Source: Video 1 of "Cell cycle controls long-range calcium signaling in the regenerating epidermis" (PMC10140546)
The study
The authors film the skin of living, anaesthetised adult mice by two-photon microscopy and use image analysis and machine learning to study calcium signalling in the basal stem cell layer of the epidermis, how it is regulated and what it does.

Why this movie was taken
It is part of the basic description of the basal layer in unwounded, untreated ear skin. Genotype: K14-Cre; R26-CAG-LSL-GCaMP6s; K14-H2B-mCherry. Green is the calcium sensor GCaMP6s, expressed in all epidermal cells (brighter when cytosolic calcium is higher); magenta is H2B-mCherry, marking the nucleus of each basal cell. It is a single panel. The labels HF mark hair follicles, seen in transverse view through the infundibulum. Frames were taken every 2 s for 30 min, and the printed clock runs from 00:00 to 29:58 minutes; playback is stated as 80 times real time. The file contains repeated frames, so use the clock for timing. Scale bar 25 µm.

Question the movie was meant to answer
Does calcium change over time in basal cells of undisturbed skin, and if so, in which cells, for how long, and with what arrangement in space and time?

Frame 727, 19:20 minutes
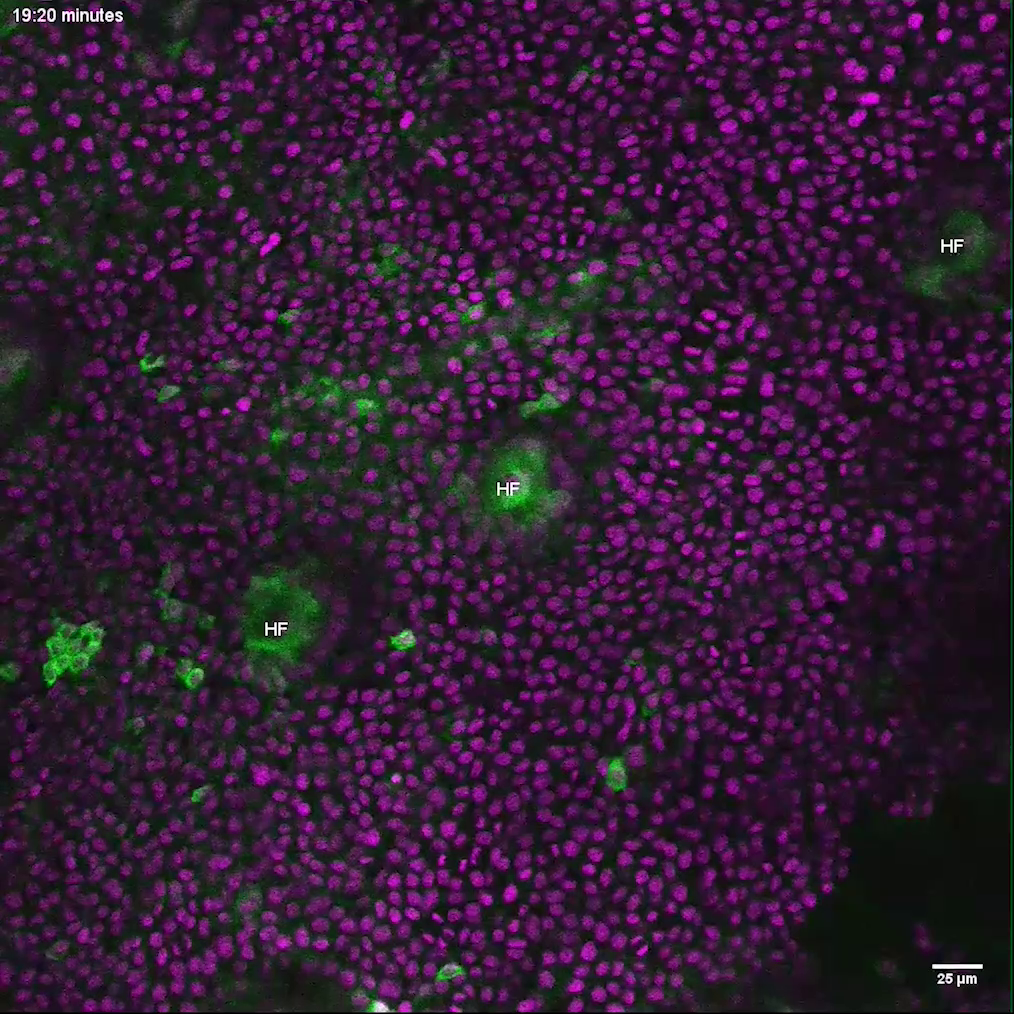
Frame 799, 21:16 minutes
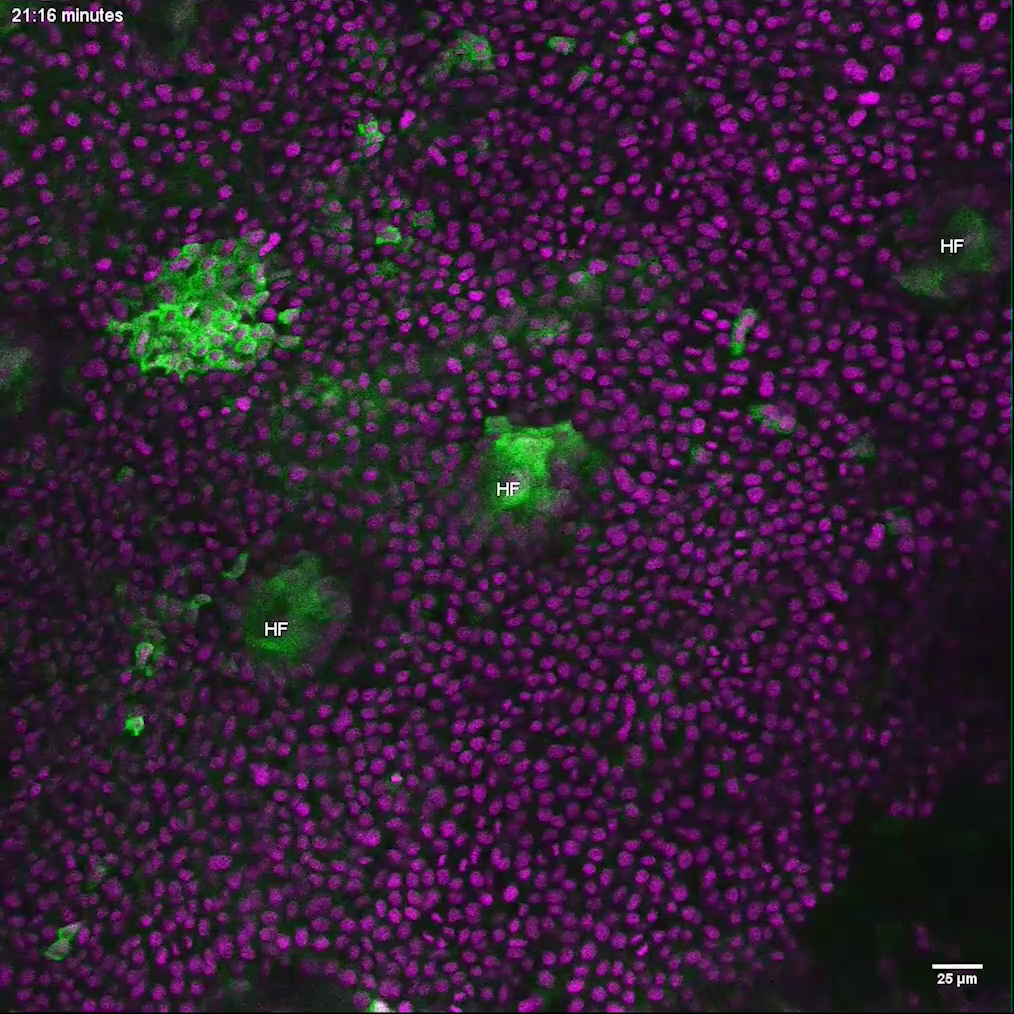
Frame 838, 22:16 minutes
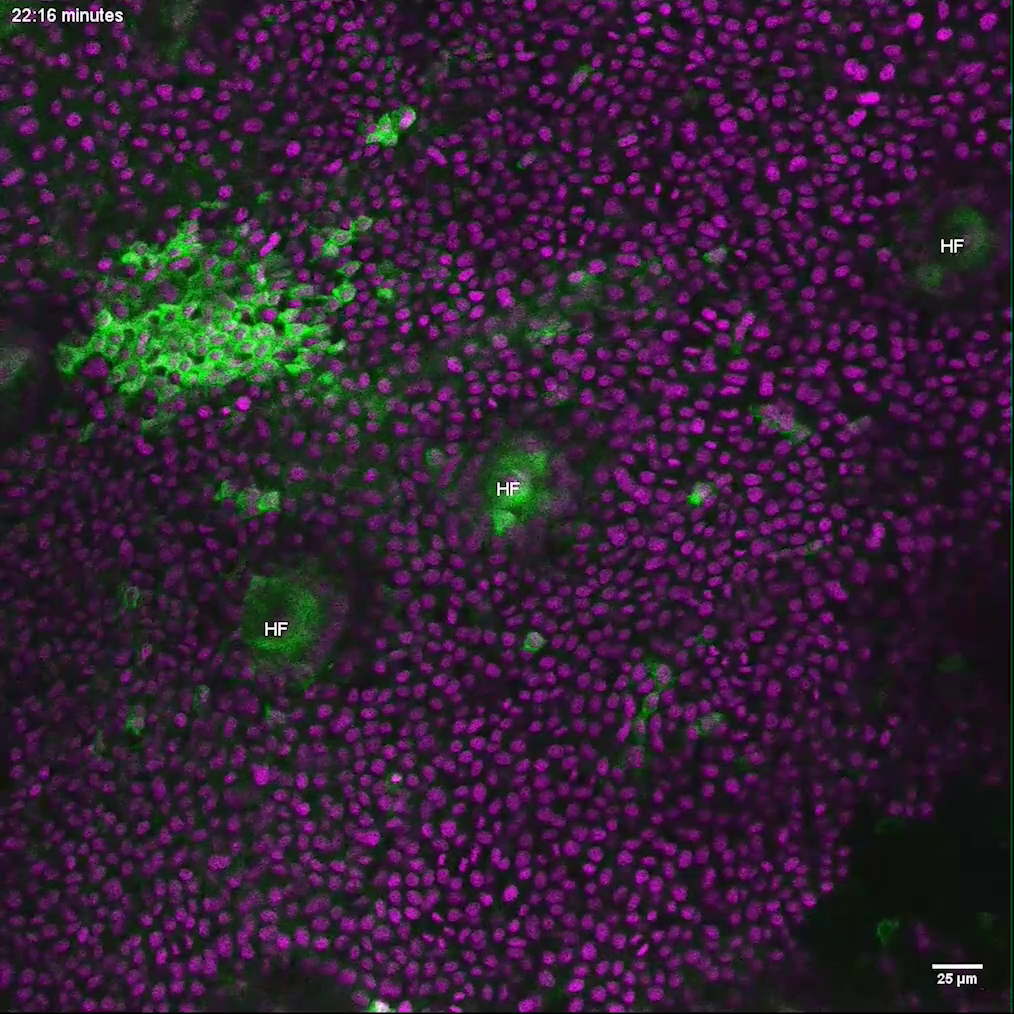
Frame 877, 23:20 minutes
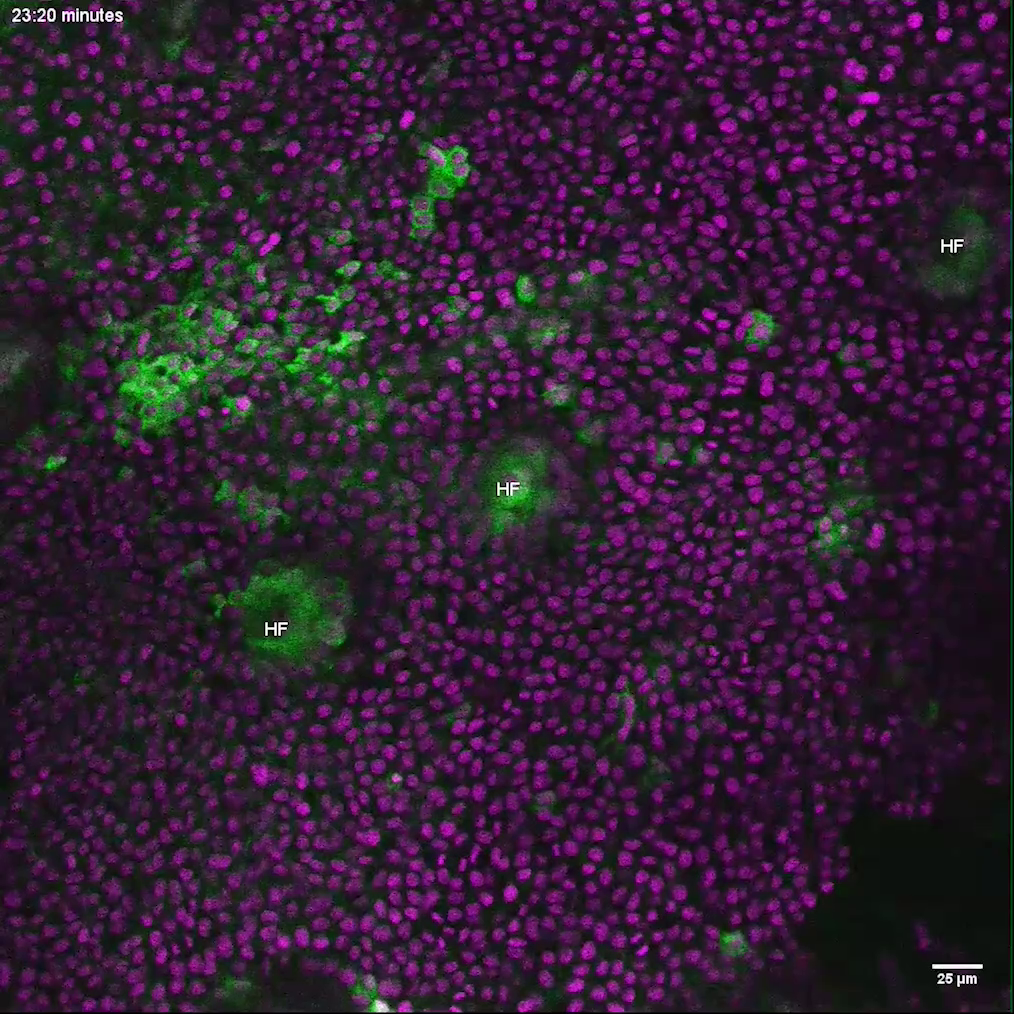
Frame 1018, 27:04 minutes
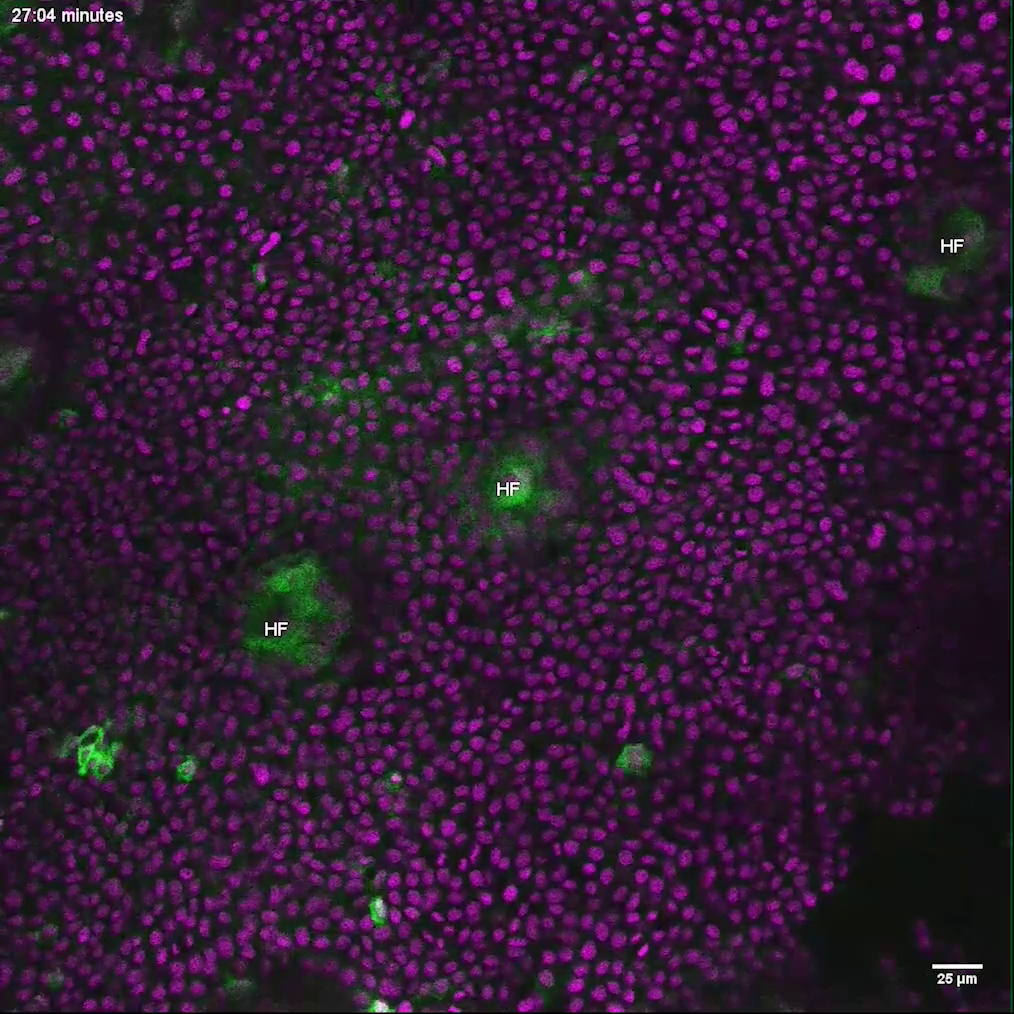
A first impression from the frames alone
Large groups slow as they grow while their starting cells stay lit, more like spread from a sustained source than a constant-speed wave. Seen: the upper-left patch was about 50 µm wide at 20:38, 90-100 µm at 21:16 and 150 µm at 22:16, so its radius grew less than proportionally with time. The lower-left group also fell to about half its initial speed. Starting cells stayed bright during growth. Established: in a uniform excitable sheet a fully regenerative wave tends toward constant speed, whereas spread from a persistent source by diffusion or partial regeneration slows and stops. Inference: a few long-lit cells may feed IP3 or ATP into the sheet, and the duration of source activity may set final group size. Uneven coupling or responsiveness could also slow the front.

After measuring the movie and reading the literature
Large skin calcium patches slow as they grow
In resting mouse skin, two large patches of calcium-lit cells spread outward more slowly with time and stopped while their starting cells were still bright, but the cells they had recruited also stayed lit, so a special long-lit source is possible yet not shown.

The cause of this slowing is untested: no event here was blocked or had its starting cells silenced, and source duration could not be separated from patch duration.

Basal skin cells sometimes light up in large calcium patches. The first reader saw two slow down while their starting cells stayed lit, and proposed a long-acting source.

The slowing is real in both. The upper-left patch grew at 0.73 then 0.33 µm/s and stopped near 60 µm radius; the lower-left fell from about 0.72 to 0.22 µm/s, but only after a slow start in which its seed lit, dimmed and relit. Drift, nuclear signal and repeated frames do not explain it. The image edge limits one side of the second patch. Early-to-late slowing appeared in 17 of 22 measurable events over five movies, by a measure that favours slowing.

The starting cells stay lit, but so do most recruits. In these two patches off-times depend little on on-times (81 and 55 cells; slopes from -0.33 to 0.33). A long-lit centre is thus not in itself evidence for a special source. This is not a general rule: only 11 of 25 detected events had slopes within ±0.35, while 9 faded rim-first, as a central drive would give.

Some results favour a relay of limited range. Far cells switch on as abruptly as near cells, new neighbours are taken up at a roughly steady rate until a sharp late drop, and growth stops 74-80 s before the seed fades to half. Others favour a source. Brightness falls with distance and delays between neighbours lengthen late; in the upper-left patch distance, not time, predicts failed uptake. I put the relay at about 45% and a source with breakdown at about 35%. ATP, IP3 and gap junctions were not tested here.

The source paper shows an event matching the upper-left patch in Fig. S1B, with 40 traces in which long domes and joint decline are visible, and reports longer spikes in larger groups. I found no measurement of front speed or slowing in what I read and searched; several figures, including S3, were not opened. The nearest known work is finite calcium discs in cultured keratinocytes. New here is the measured slowing of two spontaneous patches in living skin: a new case of a known kind.

The decisive test is to silence the starting cells in mid-event and see whether growth and plateau continue.

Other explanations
1. Persistent central source, signal broken down on the way or acting above a threshold (the reader's reading), about 35%. For: not constant speed; saturating fit nearly as good as broken line in UL (26 v 24); amplitude falls and delays rise outward; uptake fails with distance; 9 of 25 events fade rim-first. Against: unlimited square-root spread fits UL poorly overall (77) and predicts growth beyond the observed stop; rise times do not broaden; LL seed lit without spread.

2. Uniform relay slowed by random non-responding cells, about 8%. Simulations with 45-55% non-responders slowed in some runs, not others; observed recruitment is 92-100% inside 48 µm in UL and 83-100% in LL.

3. Geometry: curved sheet, out-of-focus upper part, image edge, follicle, about 10%. LL edge sectors plateau at 43-45 µm, but free sectors also plateau.

4. Display, compression, focus or motion artefact, about 2%.

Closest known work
Nearest: PMC3963930 (opened in passages). Mechanically triggered waves in cultured keratinocytes, modelled with ATP diffusion and IP3 through gap junctions: a disc expands to finite range and returns to rest, contrasted with excitable waves. What is left as new: untouched living mouse skin, measured slowing of 2 spontaneous patches, and stopping while the start is bright. I did not see slowing or off-times measured in the passages read.
PMC5317010 (opened in passages): fly disc waves reach a maximum, then collapse; about 15 µm/s, oscillatory.
PMC8601605 (opened in passages): model of initiator and standby cells; readiness of standby cells sets spread.
PMC7781602 (opened in passages): theory; relays approach fixed speed, pure diffusion goes as square root of time, decay lowers speed.
PMC10140546: source paper, opened.
PMC2928752, PMC4980486, PMC5640625, PMC10945702: search results only, not opened.

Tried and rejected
Constant-speed growth: rejected for both whole growth phases against a broken line. Unbounded square-root growth: poor overall, though close to the alternatives in UL from frame 781. Fixed per-cell spike length (slope 1): rejected in UL and LL. Source duration setting final size: not testable. Shared switch-off as a general rule: came out against, 11 of 25 events. Large event between follicles at 12-15 min: merged with bright follicles by automatic grouping (slope 0.94), so not interpreted. Demecolcine panel: slope 0.00 is cut off by the end of the movie. Cx43 mutant: three events, saturated display, slopes -1.0 to -5.0, no claim. Time or distance as cause of rim failure: distance in UL, unresolved in LL.

